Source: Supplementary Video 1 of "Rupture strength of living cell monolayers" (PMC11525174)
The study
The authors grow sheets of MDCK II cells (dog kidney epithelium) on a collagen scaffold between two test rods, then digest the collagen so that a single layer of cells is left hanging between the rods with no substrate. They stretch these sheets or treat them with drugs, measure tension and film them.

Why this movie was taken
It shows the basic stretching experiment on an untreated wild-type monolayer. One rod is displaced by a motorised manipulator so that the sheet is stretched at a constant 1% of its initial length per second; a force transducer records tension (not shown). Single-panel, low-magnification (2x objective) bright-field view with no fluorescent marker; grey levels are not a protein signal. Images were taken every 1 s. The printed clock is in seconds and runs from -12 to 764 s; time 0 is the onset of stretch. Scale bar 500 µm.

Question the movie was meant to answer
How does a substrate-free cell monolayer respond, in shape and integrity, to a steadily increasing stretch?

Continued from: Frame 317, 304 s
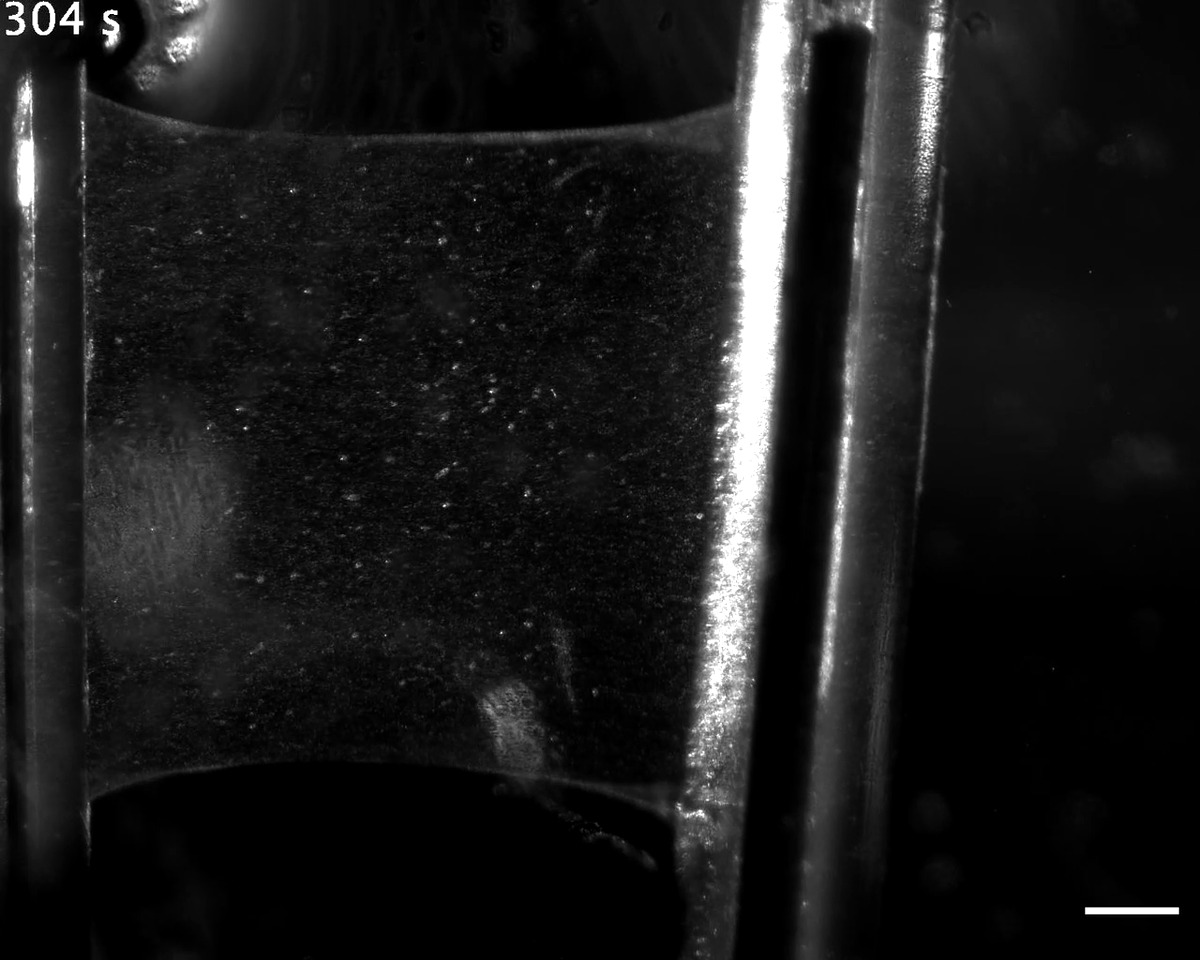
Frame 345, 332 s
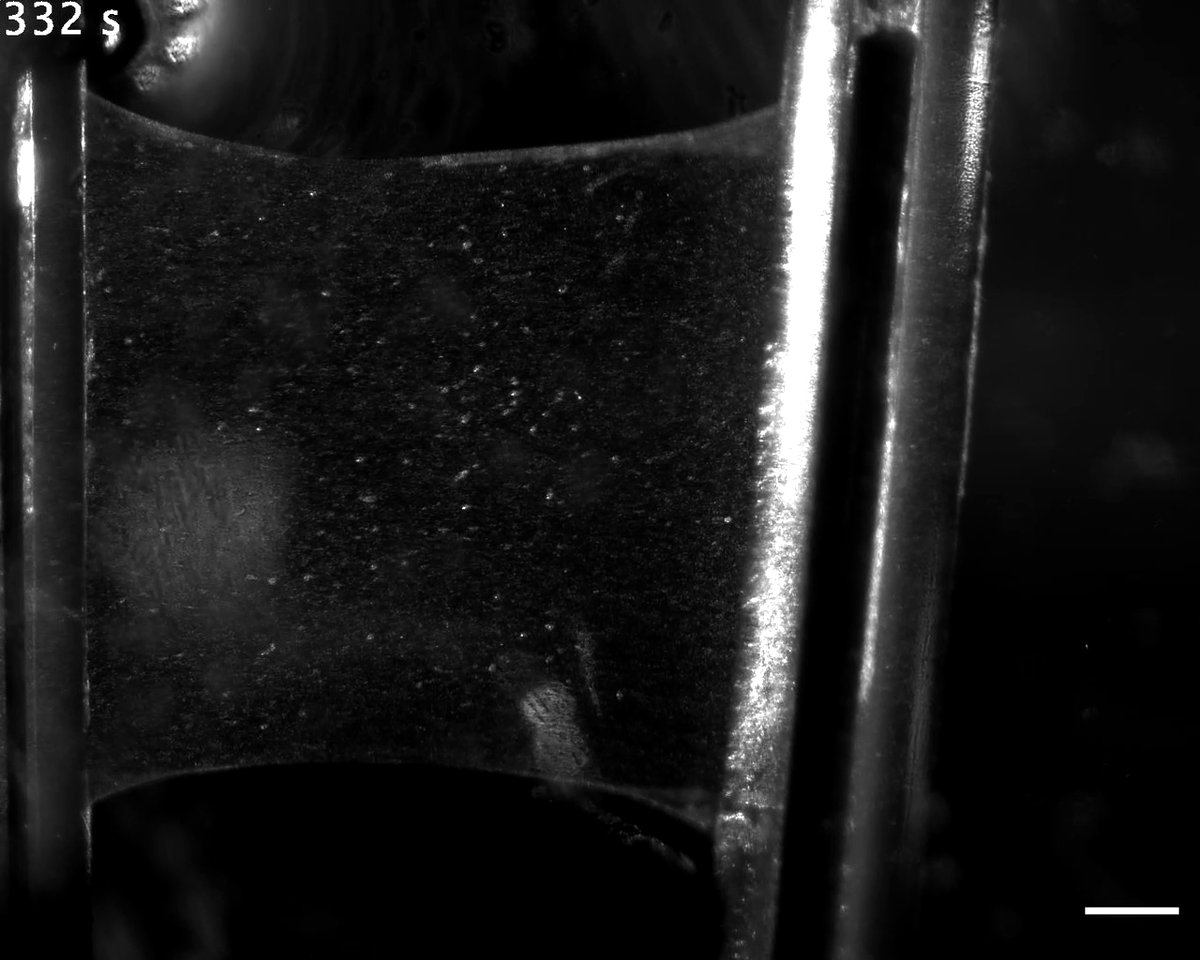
The monolayer has probably begun to fail at one free margin, where its thick edge band breaks open. Between about 312 and 320 s that margin retracts abruptly by roughly 150 µm, then nearly stops. The band's two ends draw apart, leaving some 0.4 mm of thinner, fresh edge between them, while tissue just inside barely follows. Cells of the outermost rows have therefore probably separated, and the severed band recoils because it had been carrying tension. The opposite margin holds.

At the same moment cells near the stationary rod on this side speed up and leave the rod about 65 µm in all, against 40 µm farther away. Losing the edge band probably shifts load onto that stretch of anchorage.

The span grows from about 3.4 to 3.6 mm, yet the interior stretches only about 3.5%, half as much as the span. Specks beside the moving rod advance about 150-170 µm while the rod advances 225 µm, so slippage continues at both attachments. With no hole resolved, junctions still hold the interior together.

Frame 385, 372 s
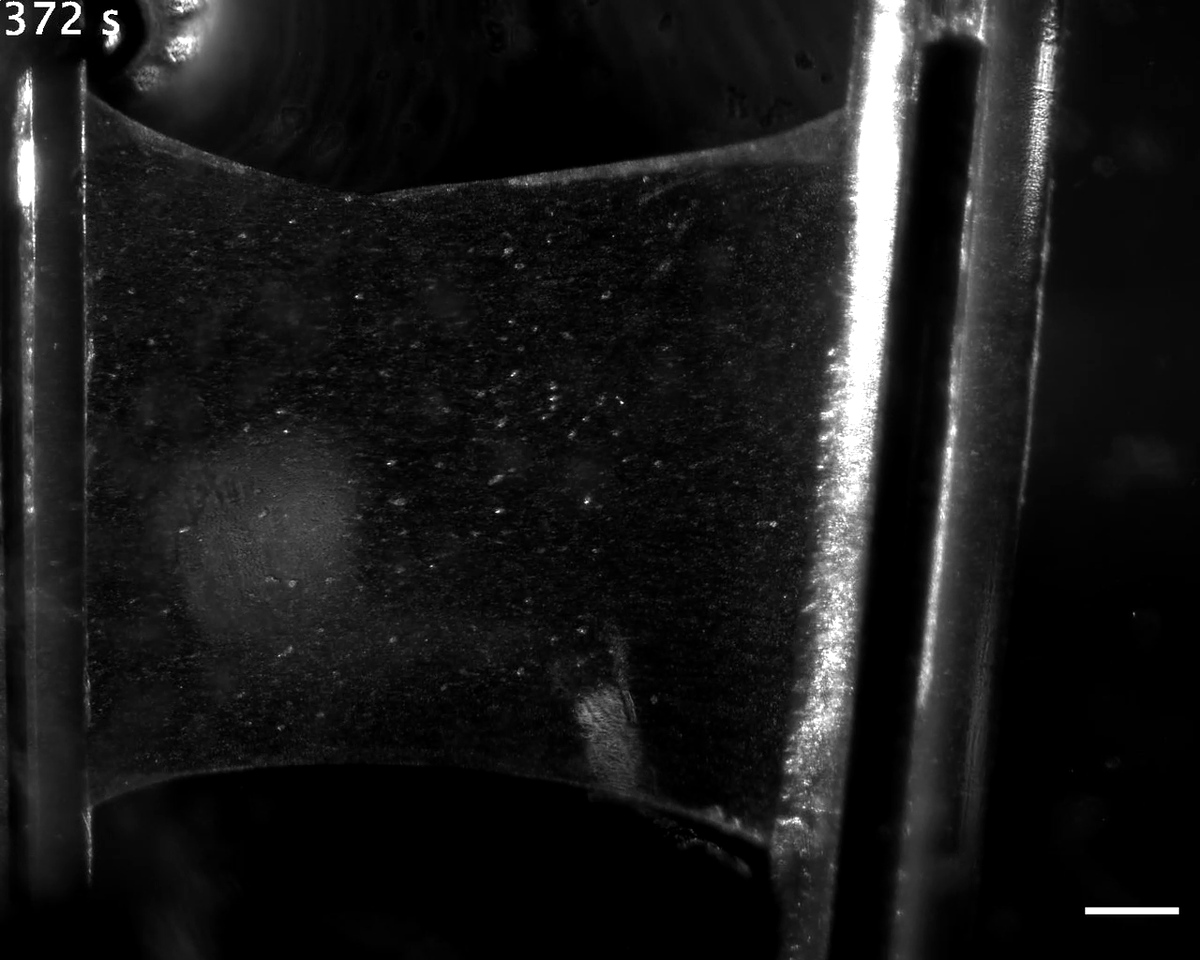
The monolayer's edge tear deepens from a smooth bow into a V-shaped notch. Its tip moves inward about 190 µm, more than half of that in the last 12 s, while specks just inside follow far less. Cells along the fresh edge are therefore separating, and the severed ends of the thick edge band keep drawing apart.

The span grows about 9%, to roughly 3.9 mm, but specks from 1.3 mm off the stationary rod to near the moving rod spread apart by only about 5%. Around half of the new length appears on the stationary side. Near the notched margin cells leave that rod by about 120 µm, against 60 µm near the intact one, so slippage there is strongest on the side that has torn. The sheet probably loses its edge tether and its anchorage together, each loading the other.

Stress probably concentrates on the few cells at the tip, whose junctions would fail in turn, although broken junctions and ruptured cells cannot be distinguished here. The interior shows no hole and still carries load.

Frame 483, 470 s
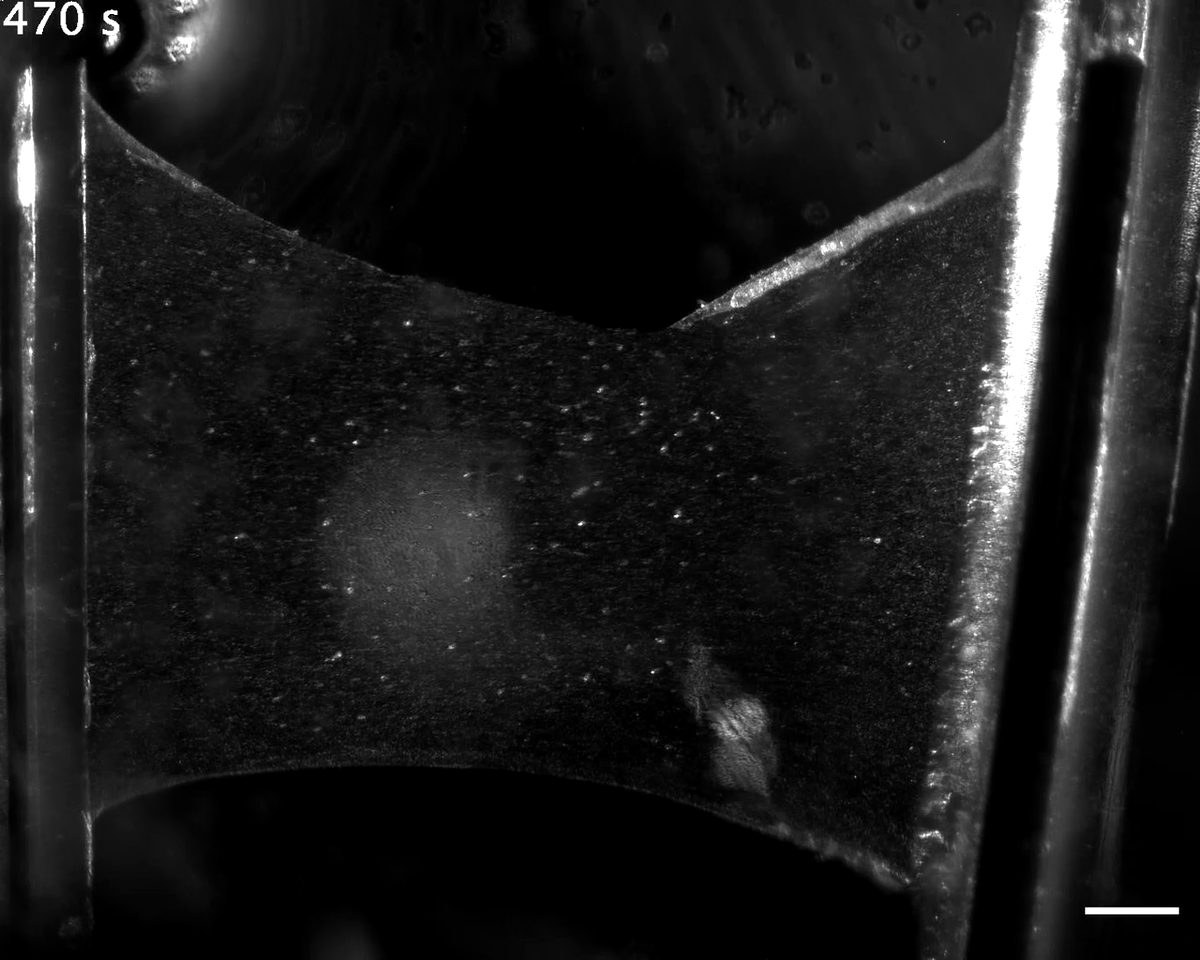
The monolayer is failing from one margin inward, but that failure crosses it gradually. The notch creeps until about 436 s, then surges roughly 290 µm inward in 18 s, for about 700 µm in all, while specks deeper inside follow by only about 80 µm. The narrowest width falls from about 3.0 to 2.5 mm.

Cells behind the notch, toward the stationary rod, stop advancing and spring back by up to about 50 µm as the surge passes, so they had stored elastic stress and now carry less load. The notch also moves past specks toward the moving rod. The margin between tip and rod shortens, thickens and scatters more light, probably because torn edge tissue recoils and bunches or rolls, with actomyosin contraction possibly helping. Cells along the other flank probably separate, leaving a fresh edge.

The span grows about 20%, to roughly 4.7 mm, but the interior between tracked specks lengthens only about 10%; much of the rest is tissue slipping from the rods. The stationary rod's drift toward the pull stops at about 430 s and slightly reverses, as expected once tearing sheds tension as fast as the ramp adds it. The opposite margin and the remaining interior still transmit load.

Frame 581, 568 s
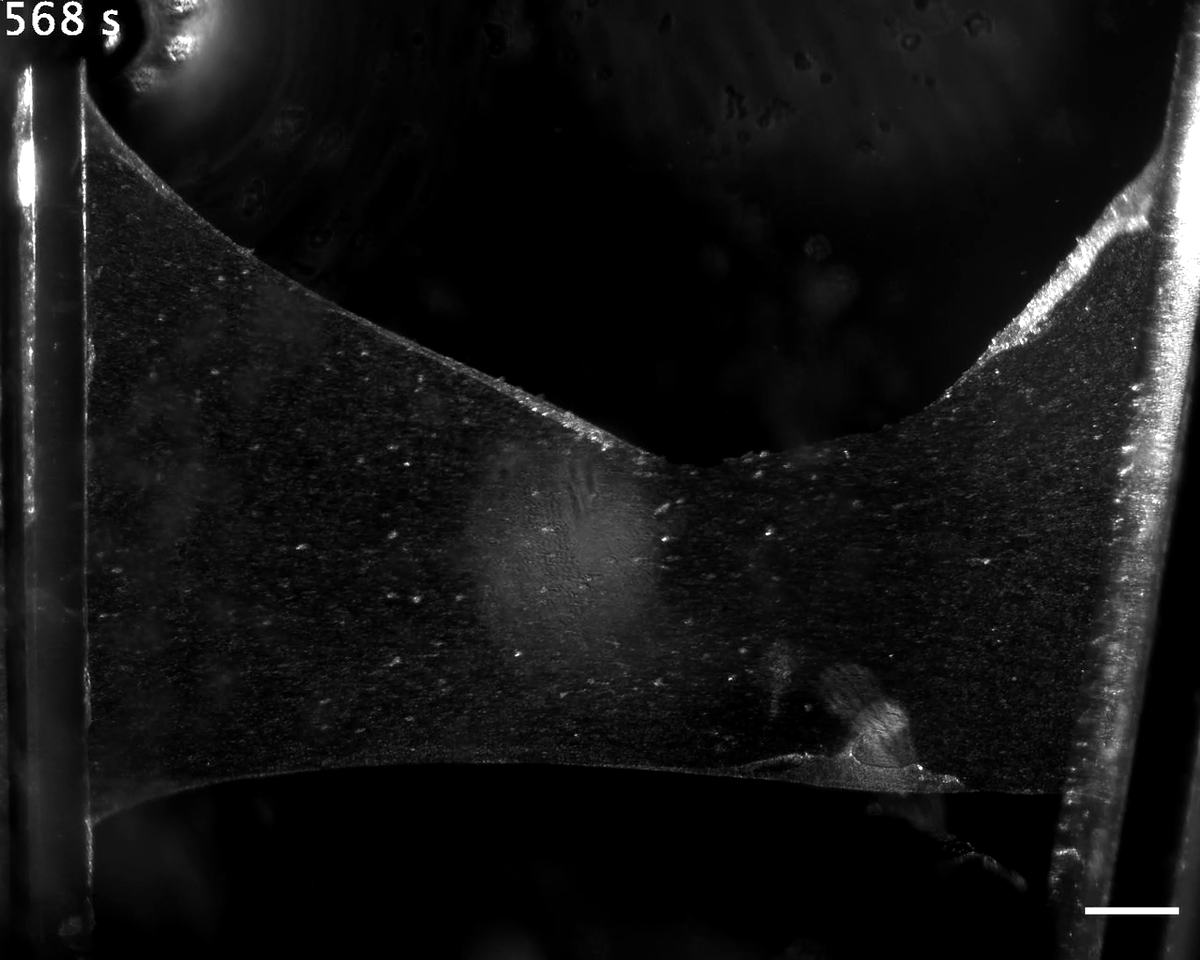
The monolayer is now tearing from both free margins, leaving a shrinking bridge of cells to carry the load. Between about 480 and 486 s the previously intact margin gives way at its flared corner on the moving rod. Its attachment retreats nearly 500 µm and the freed tissue recoils into a crumpled flap. That edge then barely changes, so the rip probably relieved a local stress concentration.

The older notch advances steadily, about 700 µm inward, narrowing the sheet from roughly 2.4 to 1.6 mm. Cells behind it near the stationary rod keep recoiling, by up to about 180 µm in the last 48 s, so this flank is unloading. After about 504 s the tear changes course: a fresh ragged edge opens toward the moving rod, while the other flank thickens as the tip works back toward the stationary side.

The rods separate by a further 0.8 mm, but in the loaded half interior cells spread apart only 7-8%. About a third of the new length is tissue slipping off the stationary rod, and the last 0.7 mm before the moving rod lengthens faster than the interior. No interior hole is resolved, so failure still spreads from the edges.

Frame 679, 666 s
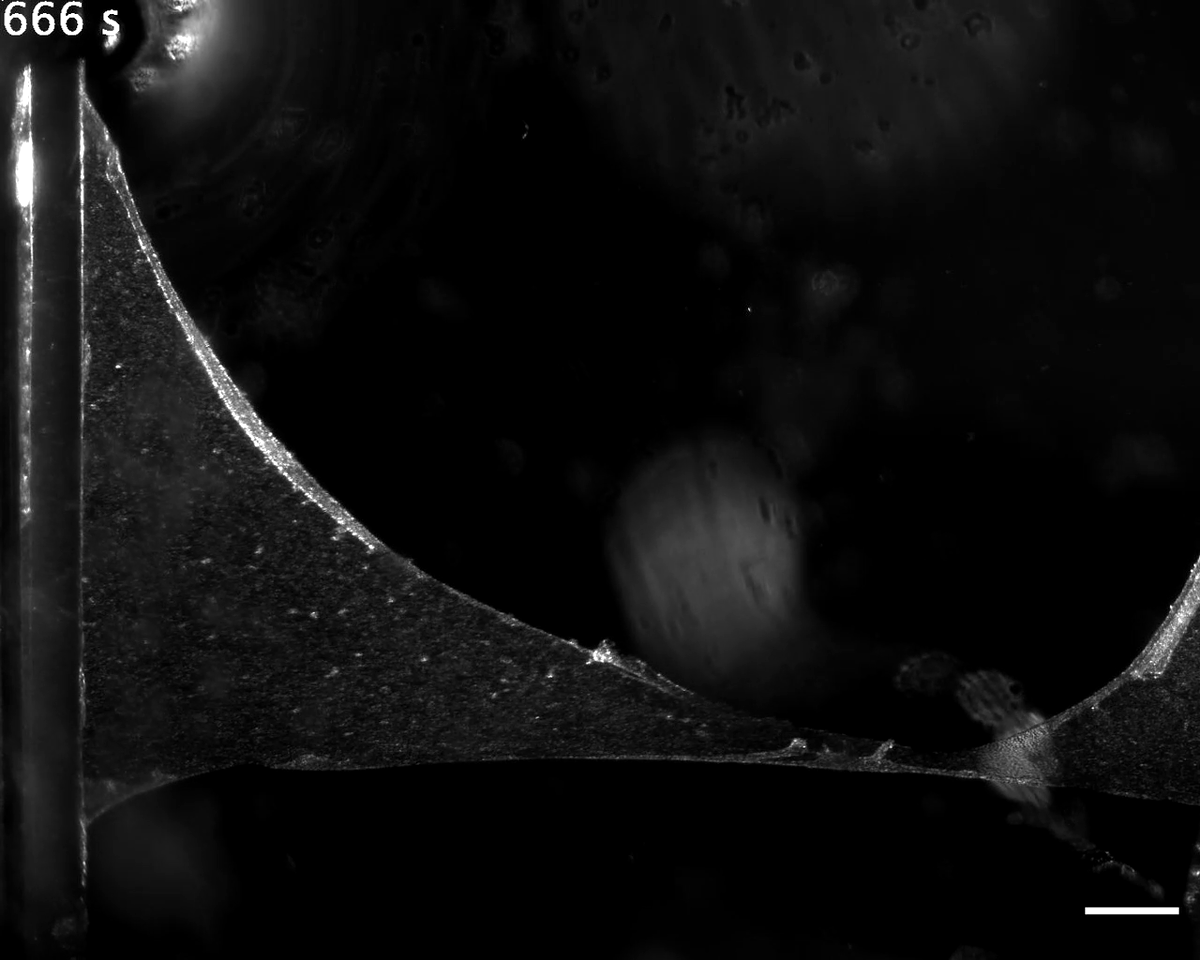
The monolayer has nearly torn through after a second failure opens inside the tissue. From about 612 s a small lens-shaped hole appears ahead of the tear tip, well away from both margins and beside a pale streak that the tissue has carried since the start. By 628 s it is about 0.25 mm long. At about 638-640 s it enlarges abruptly, reaching nearly 1 mm by 644 s with a bright, recoiled rim. The strand of cells between hole and notch then snaps within about 2 s, and its ends spring back. Tear and hole merge, cutting the bridge from about 0.7 mm at 632 s to 0.2 mm by 650 s and 0.1 mm now.

Stress ahead of the tip probably opened the hole, perhaps at a weak or uneven patch of cells. As fewer cells share the load, each surviving junction probably carries more, making the loss self-reinforcing.

Tissue on the stationary side recoils, losing about a third of its width well behind the tip, and its edge thickens. The stationary rod springs back some 17 µm, fastest as the hole merges, to about where it stood just after the ramp began. Its slow drift was therefore probably tissue tension, but its first abrupt step was not. Cells remain attached along the stationary rod, so final failure is within the tissue.

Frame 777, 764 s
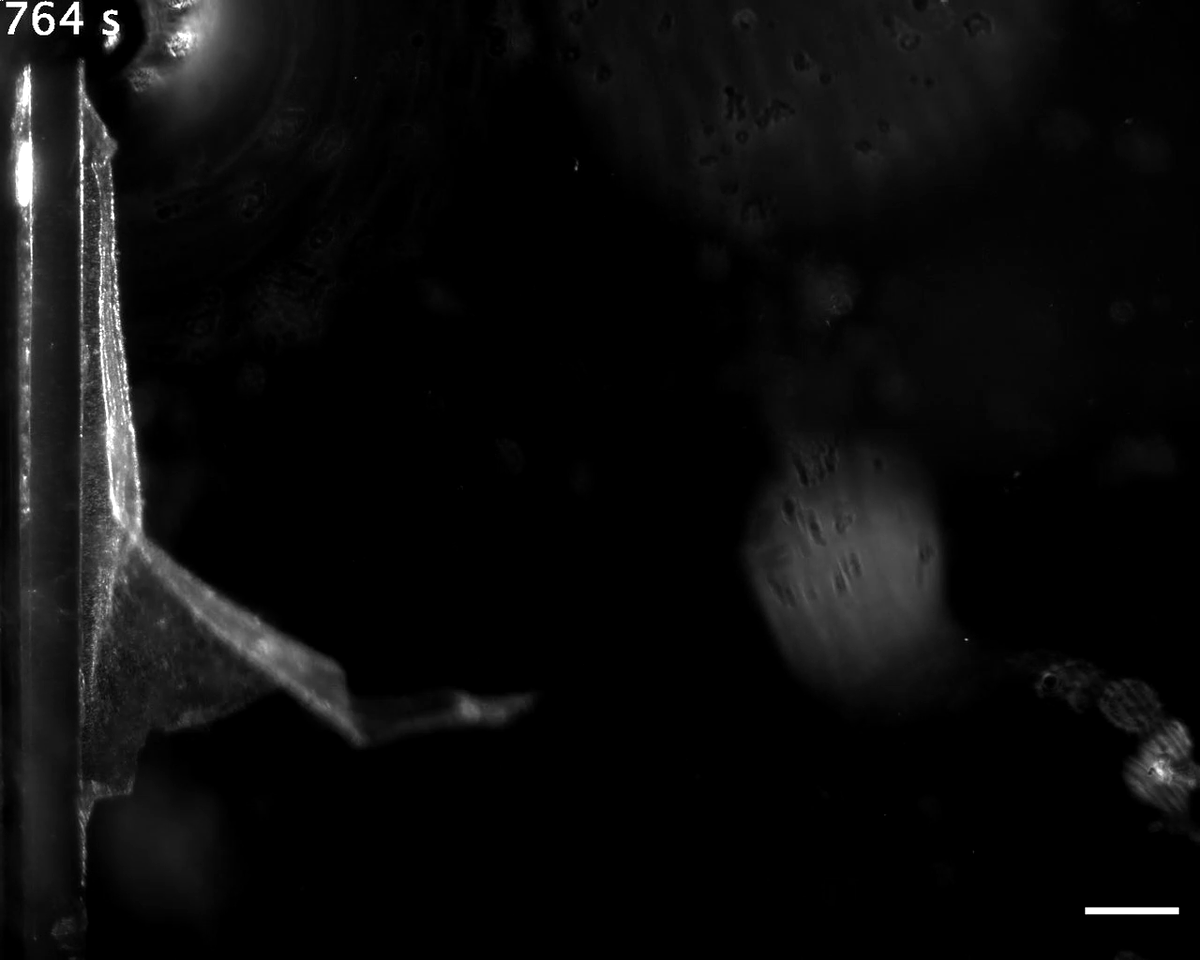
The last bridge of cells has parted, separating the monolayer inside the tissue rather than peeling it from the stationary rod. The bridge holds until 760 s, lengthening as the moving half leaves view. Its margin specks move about 250 µm toward the pull, while a clump on the torn flank retracts 350-450 µm the other way, so cells behind the tear unload while the bridge still carries force.

Between 760 and 762 s the bridge snaps and its two ends spring nearly 2 mm apart; by 764 s the remnant has collapsed toward the stationary rod as a folded flap with a thin tail. The opposite rod-side fragment, still just in view, also curls back. Such rapid recoil implies that the cells had stored elastic stress; folding prevents a measure of permanent strain. The stationary rod moves back only about 1 µm more, so this bridge was carrying little of the sheet's earlier load.

The thickened torn edge has two sharp borders, so it was probably a roll rather than simple bunching. In other work, suspended MDCK sheets curl through myosin-generated bending once tension falls. Cells let go near the rod's far corner but remain anchored along most of it, and the flap stays coherent, so most surviving junctions probably outlasted the load that broke the bridge.

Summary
The suspended MDCK II monolayer carries load from cell to cell, without matrix. In other work, E-cadherin junctions link actomyosin cortices and desmosomes link keratin networks; neither is visible here. From 0 to 112 s the sheet nearly doubles its length while specks spread in proportion and width barely changes, so cells probably elongate and thin rather than exchange neighbours. From about 120-130 s tissue begins to slip off the stationary rod, and from about 200-230 s off the moving rod, yet interior strain stays even, reaching about 2.7-fold at 232 s and threefold at 304 s. The stationary rod drifts toward the pull, roughly twice as fast after about 170 s, as if tension were rising more steeply. At about 312-320 s the thick band along one free margin breaks open, and the tear sharpens into a notch by 372 s. It then creeps and surges inward while the opposite margin rips at its rod corner by 486 s. From about 612 s a hole opens ahead of the tip; it widens abruptly at about 640 s and merges with the tear at 644-646 s. A thin bridge survives until 760 s, snaps by 762 s, and the remnant folds back onto the stationary rod.

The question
The movie answers this partly. The substrate-free sheet first responds as a coherent solid: its cells elongate evenly to about 2.7 times their starting length, hardly narrow and show no resolvable hole (-12 to 232 s; compare -12 and 168 s). Integrity is then lost progressively: anchorage slips, one margin breaks (312-320 s), the tear narrows the sheet (372-632 s), an interior hole joins it (612-646 s), and the last bridge parts within the tissue (760-762 s). Rod separation overstates cell strain increasingly after about 130 s. Cell shapes, junctions and small gaps are unresolved. The force trace is not shown; the rod's drift suggests stiffening and its return (575-668 s) shows the load collapsing, but this is an uncalibrated guide. The parts played by keratin, actomyosin and cadherin remain untested.

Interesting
1. Late lengthening enters largely from the rods (120-568 s). Specks emerge from both rod edges and travel inward almost in parallel, so cells are probably sliding or peeling off their anchorage rather than softening beside it. I am confident of the uneven strain and fairly confident of slippage. Tracking labelled nuclei on and beside the rods would confirm it.

2. The first visible tear starts at a free margin, where a thick edge band breaks, but the last large advance comes from an interior hole that opens ahead of the tip and merges with it. Stress there may exceed what junction bonds can repair, perhaps at a weak patch. The sequence is clear at this resolution; the mechanism is a guess. High-magnification E-cadherin and membrane imaging ahead of a laser-cut notch, at several stretch rates, would distinguish junction separation from cell rupture.

3. The unloaded tissue recoils and probably rolls (from about 436 s, most strikingly at 762-764 s). Elastic stress may be stored in keratin, with myosin driving the curl. Recoil is clear; its molecular source is not. Cutting sheets at set strains, with and without myosin inhibition or keratin depletion, would measure residual length and curling.

